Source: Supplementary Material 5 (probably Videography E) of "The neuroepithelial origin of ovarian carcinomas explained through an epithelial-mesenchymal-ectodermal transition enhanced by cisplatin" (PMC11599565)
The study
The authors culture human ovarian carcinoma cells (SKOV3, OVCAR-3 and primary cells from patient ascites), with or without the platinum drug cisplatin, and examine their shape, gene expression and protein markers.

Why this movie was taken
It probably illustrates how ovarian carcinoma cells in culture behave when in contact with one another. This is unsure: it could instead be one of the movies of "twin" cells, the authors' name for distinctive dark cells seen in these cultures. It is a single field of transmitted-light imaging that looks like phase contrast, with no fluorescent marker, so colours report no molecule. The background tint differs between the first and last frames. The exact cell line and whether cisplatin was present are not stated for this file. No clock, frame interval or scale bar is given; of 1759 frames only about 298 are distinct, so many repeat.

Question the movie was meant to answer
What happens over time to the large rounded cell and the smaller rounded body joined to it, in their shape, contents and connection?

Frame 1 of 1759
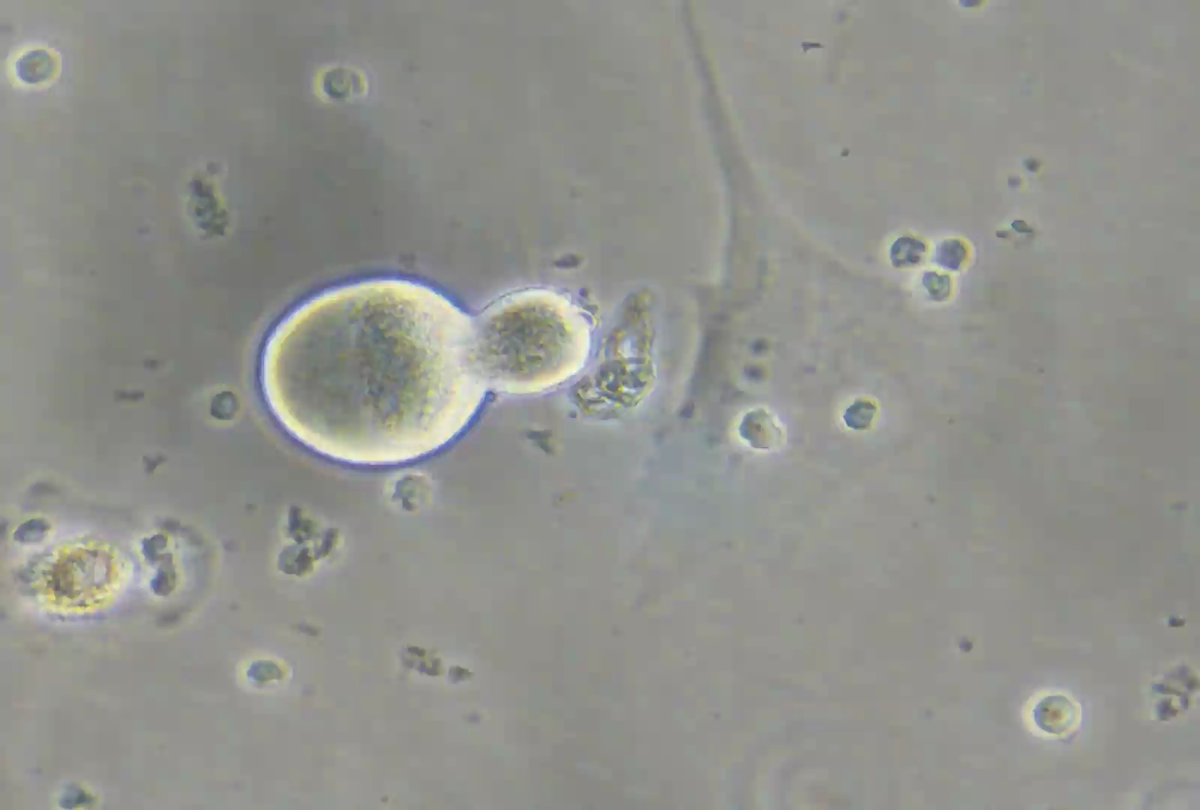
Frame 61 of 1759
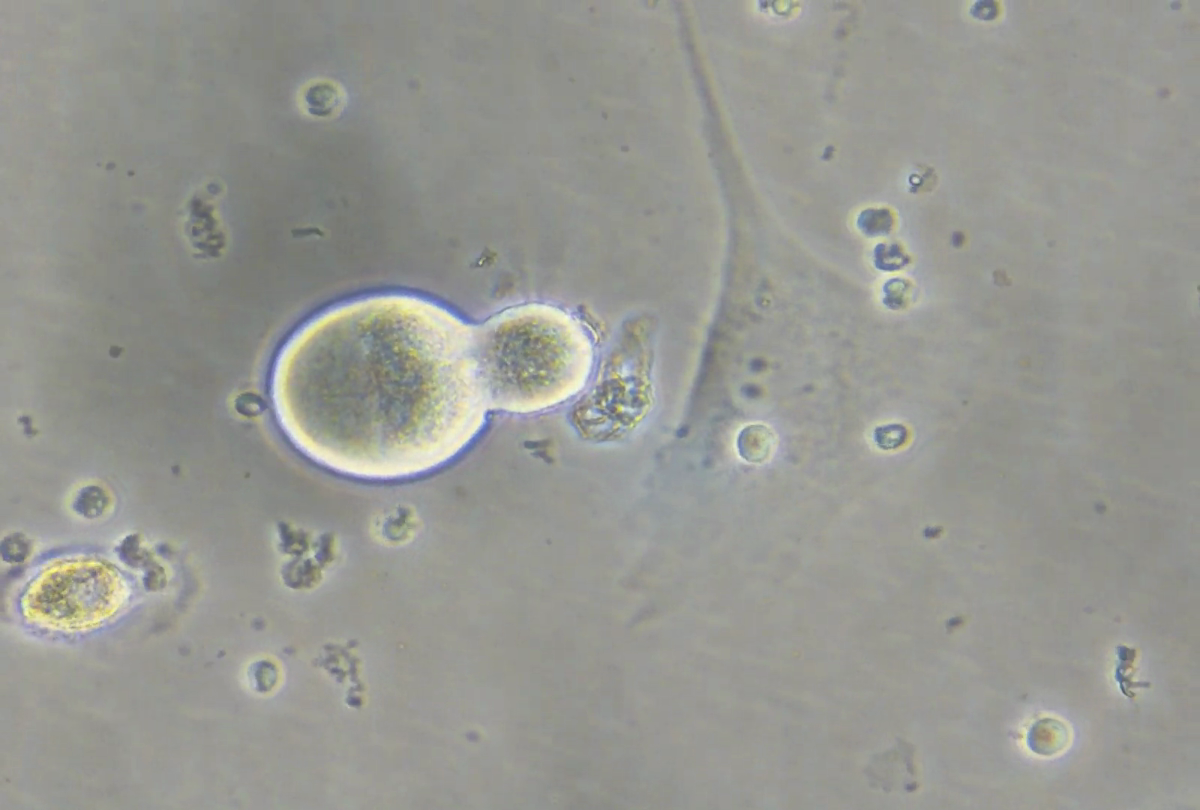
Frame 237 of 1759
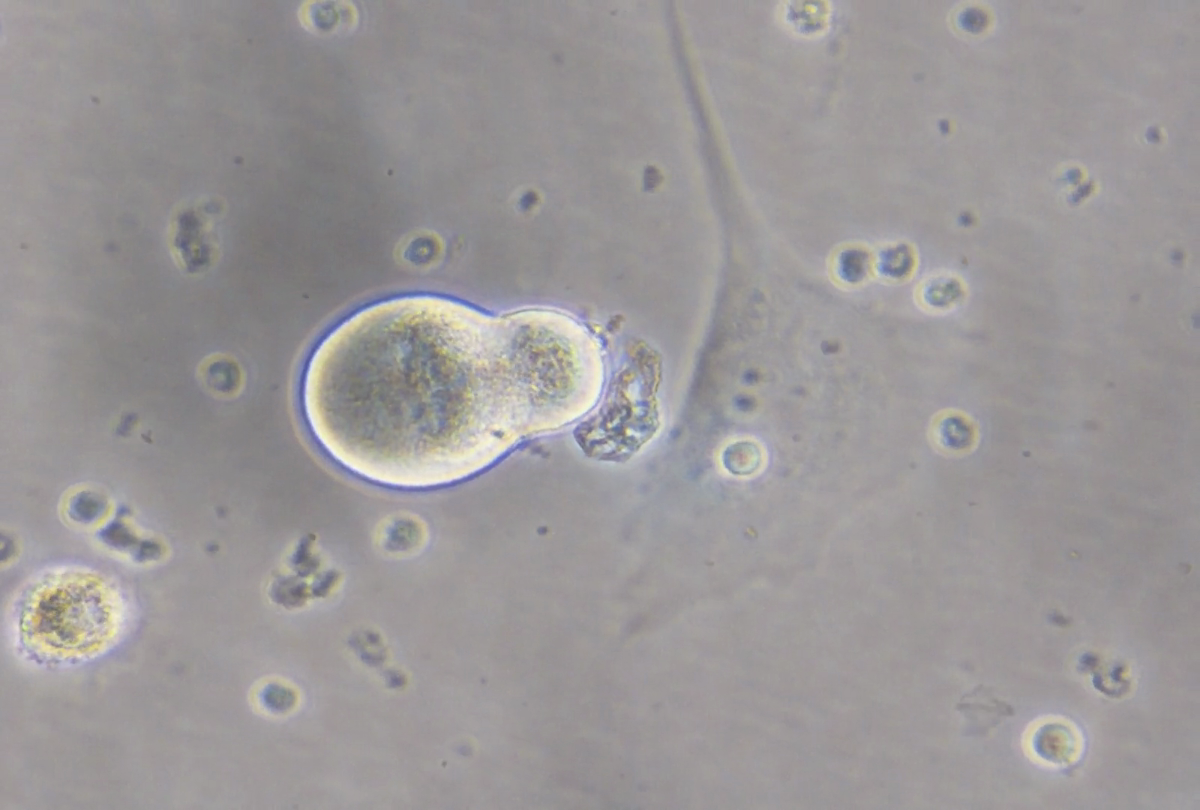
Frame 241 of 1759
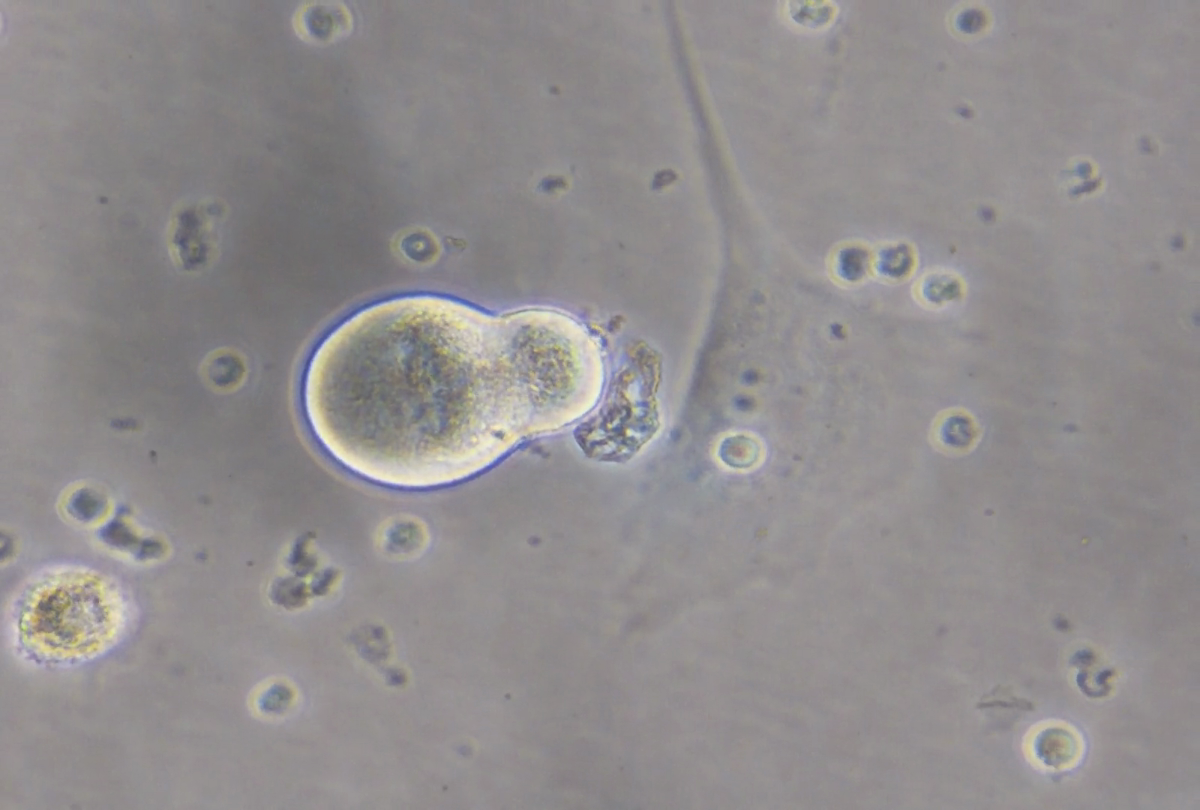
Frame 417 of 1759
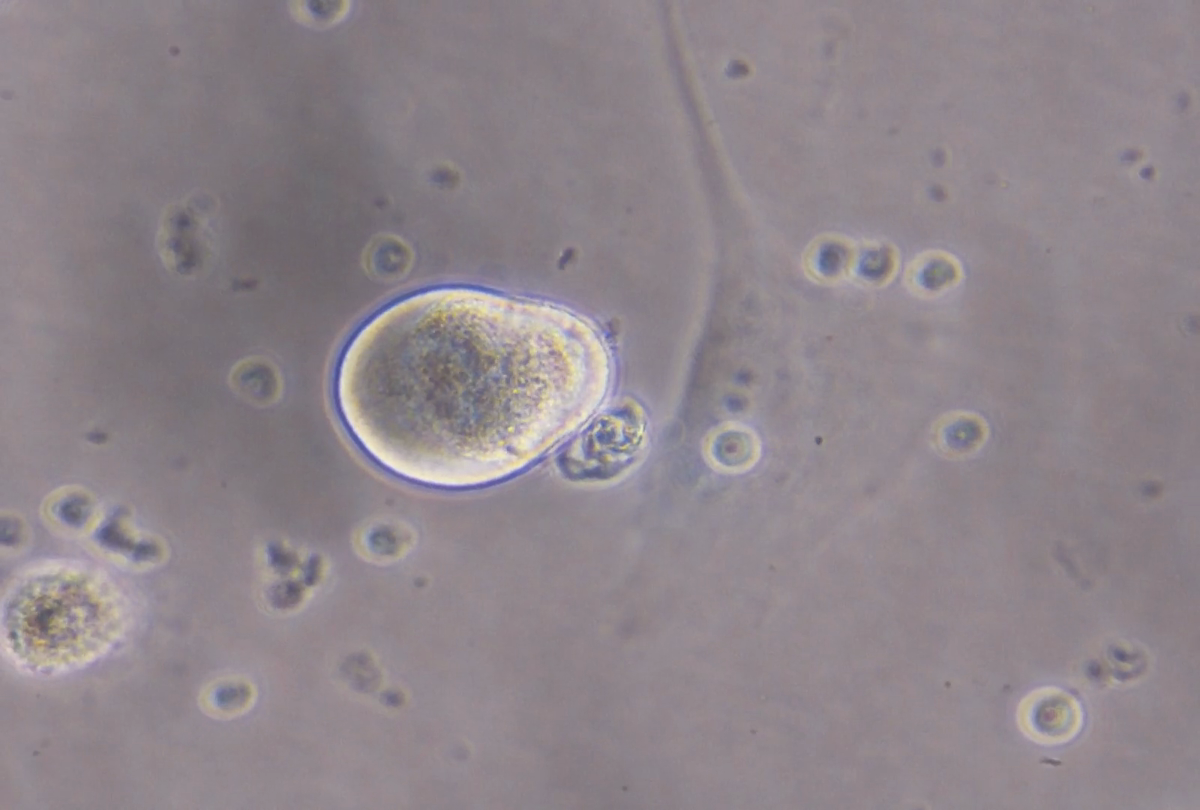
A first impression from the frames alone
The pair's centre of mass moves by nearly half a body length toward the spread cell while it merges, then stops. In the frames, the far pole of the large body travels a long way toward the small end. The small body's tip does not move back to meet it and even advances slightly. Estimated by eye and weighting the two bodies by apparent volume, the mass centre shifts by roughly 40-50% of the final long axis. Debris stuck to the substrate drifts slightly the opposite way over the movie. Two free drops coalescing by surface tension should keep their common mass centre fixed, with the smaller one moving more (established). The large body is therefore probably being pulled toward, or poured into, a small end held by adhesion, retraction fibres or the spread cell. The shift ends when the outline settles, so traction and merging look coupled. Earlier notes mention large-end movement only for 417-645 and treat the merger as cortical rounding. A cell retracting its trailing mass into an adherent front would look similar to fusion.

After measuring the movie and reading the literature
Merging pair drifts toward its smaller end
In one movie, while two joined round bodies in an ovarian cancer culture merge into one, their common centre moves 38 to 51% of the final body length toward the small end, so they did not behave as freely floating drops, but the movie does not show what moves them.

What cannot be tested comes first. This is one pair in one movie, without scale, clock or labels. Adhesion and force are invisible in phase contrast, so the cause of the movement is inferred.

The movie shows a large round body joined to a smaller one beside a thin spread cell. Over the first third of the file the waist disappears and the two become one nearly round body. The first reader noticed that this merger is lopsided: the large body travels while the small end does not come back to meet it. That is real.

Between frames 1 and 643 the common centre moved 124 px toward the small end after drift correction, or 93 px without it. The final body is 243 px long, so this is 51% or 38%. The far pole moved 143 px and the tip advanced 56 px (112 and 24 raw). Landmarks move the opposite way. One landmark track had slipped, but locating the spread cell's two spots independently still gives about 118 px. A speck beside the neck stays put while the pair passes over it. A force-free merger would have sent the tip back about 69 px (inference).

So something outside the pair supplies force or unequal drag. The simplest account is that the small end is held better than the large one, and internal tension draws the loose large body in. No active pull is needed. Against a fixed anchor, the corrected tip itself moves 56 px, so anchoring explains about 69 of 124 px; with raw positions it explains most of the motion.

The stronger claim, that traction and merging are coupled, is weak. Speed of shift and speed of shortening correlate at only 0.25 (17 bins). The shift slows when the outline settles, but the finished body later slides 14 px with almost unchanged length. Of six loose bodies tracked acceptably, two moved 50 px or more in the pair's direction and the others stayed or went the other way. Ordinary sliding may contribute. There is no uniform flow, and the loose body just under the pair barely moved.

Nothing ties the movement to the spread cell in particular. None of the four other movies contains a comparable merger.

The paper cites Videography E for cell-cell fusion and, in the passages read, measures no movement; Figures 2a, 2b, 3a and 6a do not show this event. The nearest paper opened reports coalescing ovarian cancer spheroids in suspension. I found no report of such a shift in limited searches. It is probably an ordinary consequence of merging on a surface, and the bodies may be single cells or small clusters.

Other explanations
1. Active traction: a cell retracting its rear into an adherent front, or pulling by the spread cell (about 20%). For: the tip advances, toward the spread cell. Against: no strand to the spread cell is seen, and centroid speed hardly follows shortening speed (r=0.25, 17 bins of 40 frames).
2. Independent translation, local flow, tilt or rolling added to a passive merger (about 20% as main cause, likely a contributor). For: of 6 loose bodies tracked acceptably, corrected shifts were -56, -13, -12, +5, +53 and +103 px, so 2 of 6 moved 50 px or more the same way as the pair; the finished body slides later without shortening. Against: directions are mixed, so no uniform flow; the loose body just under the pair moved +5 px.
3. Stage drift or focus parallax (under 5%). Landmarks move opposite to the pair and agree; raw motion is still 38%. Focus changes could inflate the correction, so 38-51% is the fair range.
4. Segmentation or weighting artefact (under 3%). The area centroid agrees, and the far pole alone moved 112 px raw.
5. Identity (not ranked): two cells fusing, a failed division closing up, or two small clusters coalescing would all look like this. It changes the meaning, not the motion.

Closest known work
Nearest opened: PMC8358442 (passages). Ovarian cancer 'moruloid' spheroids coalesce within 24 h in co-culture in suspension; mature ones do not. Same: ovarian cancer bodies coalescing. Differs: suspension and scored images, no centre-of-mass tracking in the passages read.
PMC7387529 (passages opened): spheroid fusion beyond the liquid-drop model, in hanging drops. Same: merging that departs from ideal drops. Differs: no asymmetric displacement in the passages read.
PMC11599565 (passages opened): names fusion, no motion analysis.
PMC9172076 (opened, keywords hit only a reference; abstract seen): fusion of SKOV3 and COV318 cells.
PMC11285874 and PMC9957731 (abstracts only): adherent aggregate flows; time-lapse of polyploid giant cells.
Left as new: only the measured lopsided shift in this one pair.

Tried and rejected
Threshold segmentation swallowed debris at frames 181-301. The first polar outline stuck above the large lobe; replaced in a check. Template tracks of the left debris clump, filament and several loose bodies slid off target. The spots' template track also slipped by frame 643 and was rechecked with independent blob detection. Of 9 backward loose-body tracks, 3 (loose1, 2 and 4, at +24, +96 and +8 px corrected) were excluded as off target or doubtful; +96 is in the pair's direction and would favour the drift rival. Coupling of shift to shortening was tested and is weak.

